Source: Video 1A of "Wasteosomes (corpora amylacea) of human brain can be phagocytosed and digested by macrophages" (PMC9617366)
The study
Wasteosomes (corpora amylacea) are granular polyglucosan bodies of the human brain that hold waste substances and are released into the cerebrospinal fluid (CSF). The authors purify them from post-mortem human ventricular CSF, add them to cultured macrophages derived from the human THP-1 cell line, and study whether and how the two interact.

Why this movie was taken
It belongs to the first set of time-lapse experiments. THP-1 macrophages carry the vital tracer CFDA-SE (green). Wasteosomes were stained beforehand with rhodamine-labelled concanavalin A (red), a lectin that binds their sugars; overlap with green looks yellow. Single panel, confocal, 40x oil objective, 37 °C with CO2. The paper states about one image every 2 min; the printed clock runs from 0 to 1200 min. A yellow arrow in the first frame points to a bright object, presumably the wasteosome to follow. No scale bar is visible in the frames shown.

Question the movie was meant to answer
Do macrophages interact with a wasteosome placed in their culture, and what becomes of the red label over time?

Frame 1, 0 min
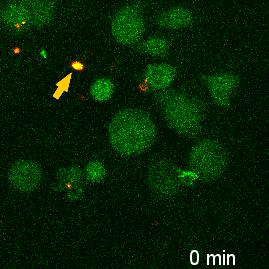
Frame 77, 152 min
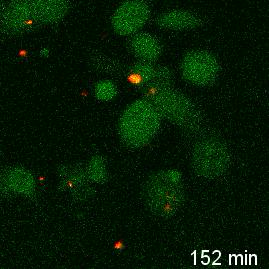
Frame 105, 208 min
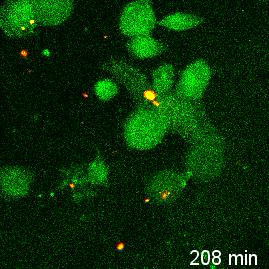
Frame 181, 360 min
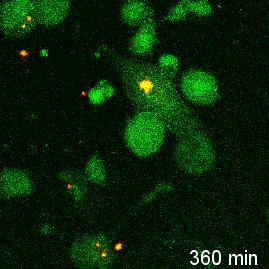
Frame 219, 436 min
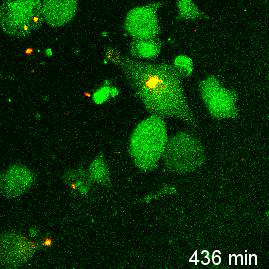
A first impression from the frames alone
All three visible captures seem to be made by macrophages that already carried or touched labelled particles. Seen: before taking new bodies, the crawling macrophage (about 372 min) and the corner macrophage (about 696 min) each already carried small labelled particles. The cluster that takes the wasteosome has labelled specks at its edge from 0 min. The small round macrophage nearest the wasteosome, the ovoid macrophage and the spread neighbour gain no clear label, and the last two stay near the cargo for hours. Inference: either a minority of cells is strongly phagocytic, or a first encounter primes a cell for more uptake, for example by receptor clustering or by lectin on its surface making it sticky. The background implies neither. Three events are few, and it is uncertain which cell in the cluster owned the early specks.

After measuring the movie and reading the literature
Unlabelled macrophages can also capture labelled bodies
The claim that only macrophages already carrying labelled material capture more of it fails as a rule, because 1 of 5 captures seen in this movie was made by a macrophage with no visible label, although 3 of the other 4 were by labelled cells, so a weaker tendency remains untested.

The decisive test, capture rate per contact for labelled and unlabelled macrophages, could not be run: the movies hold too few contacts that can be followed. What can be tested is the first reader's word 'all', and that fails.

In the main movie five captures or attachments can be made out. Three of five were by a cell already carrying label: the crawling macrophage's second speck and its bottom body at about 360-372 min, and the corner macrophage's left body at about 692-700 min. One of five was by a cell without visible label: the crawling macrophage itself, which showed no red above background at nine times from 0 to 72 min and then met a drifting speck at 76 min, when its maximum rose to 220 and stayed raised. The fifth, the wasteosome, is undecided, because the specks in the cluster move from the edge of one cell to the tip of the wedge cell that the authors mark as the phagocyte. The first reader started the crawler's history after its first two captures.

The comparison with unlabelled neighbours is weak. Before the crawler came, no cell was near the bottom body at the sampled times. The small round cell came close to the wasteosome without clear overlap and later broke up. The ovoid cell stayed unlabelled beside cargo already inside another cell.

Other movies cut both ways. In Video 2A a small macrophage with no red attaches to a large wasteosome and then fills with red. But a larger unlabelled neighbour touches the same body early, parts from it without clear label, and gains red only after rejoining. In Video 3A an unlabelled elongated cell touches and leaves without clear gain, while a cell carrying red comes beside the body. Video 4B shows contacts without obvious gain. Videos 2B and 3B do not decide the order. Stable differences between cells therefore remain possible.

My reading is geometry and timing: a cell that meets several bodies is labelled by its later captures. This cause is inferred. Fields were chosen partly for macrophages near wasteosomes. Long delays by labelled cells give no sign of priming, but with one plane and few events a graded effect cannot be excluded.

The source passages and Figs 1 and 2 do not score prior load; Figs 3-8 were not opened. The nearest opened paper, on Drosophila, already shows that corpse uptake primes macrophages. Nothing new is established here.

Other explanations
(a) Stable differences in phagocytic drive between cells (about 13% as the main cause): for, the crawler takes 3 bodies, and unlabelled cells in 2A and 3A touch a body without clear early gain; against, in the main movie the cells without label had little or no opportunity, and the 2A cell later gained label. (b) Priming by a first encounter, as a graded effect (about 7%): for, 3 of 4 decidable captures by labelled cells; against, the crawler's first capture needed no visible label, its second speck lingered about 40 min at the edge, and the left body sat near the labelled corner cell for about 690 min. As an absolute requirement it is contradicted by the crawler. (c) Lectin making labelled cells sticky (about 5%): for, the wasteosome ends against the specks; against, 2A attachment without visible label. (d) Hidden label above or below the plane in the 'unlabelled' crawler: cannot be excluded with one focal plane; against, nine samples over 72 min show none.

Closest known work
PMC9617366 (source, opened in passages): same movie; no analysis by prior load found. PMC4912690 (opened in passages), the nearest: corpse uptake primes Drosophila macrophages for wound recruitment and bacterial uptake, while naive cells still eat beads and debris, and beads do not rescue wound recruitment. Same: the notion that a meal changes later behaviour. Differs: fly, corpses, experimental proof. PMC10870015 and PMC9869949 (search abstracts only): continual efferocytosis. PMC2703801 (abstract only): bacterial uptake assay, not a direct match. Left as new by this movie: nothing established; only an untested graded effect for wasteosomes.

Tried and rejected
Tests the claim needs and that could not be run: capture rate per contact for labelled and unlabelled cells (too few followed contacts); ownership of the early specks in 3D (one plane); sequential two-colour doses and lectin-free captures of small bodies (no such movie). Wasteosome distances in a check were caught by the drawn arrow and discarded; a check replaced them. The left body's distance depends on threshold, so only a range is given. Summed red was not relied on because green bleeds into red; local maxima and pixel counts were used. In a check the whole-image red count includes the printed clock and was ignored; green cells merge there, so 'no red' applies to the group. Video 2B starts with cells already at the bodies, and the labelled cell in 3B could not be followed back.

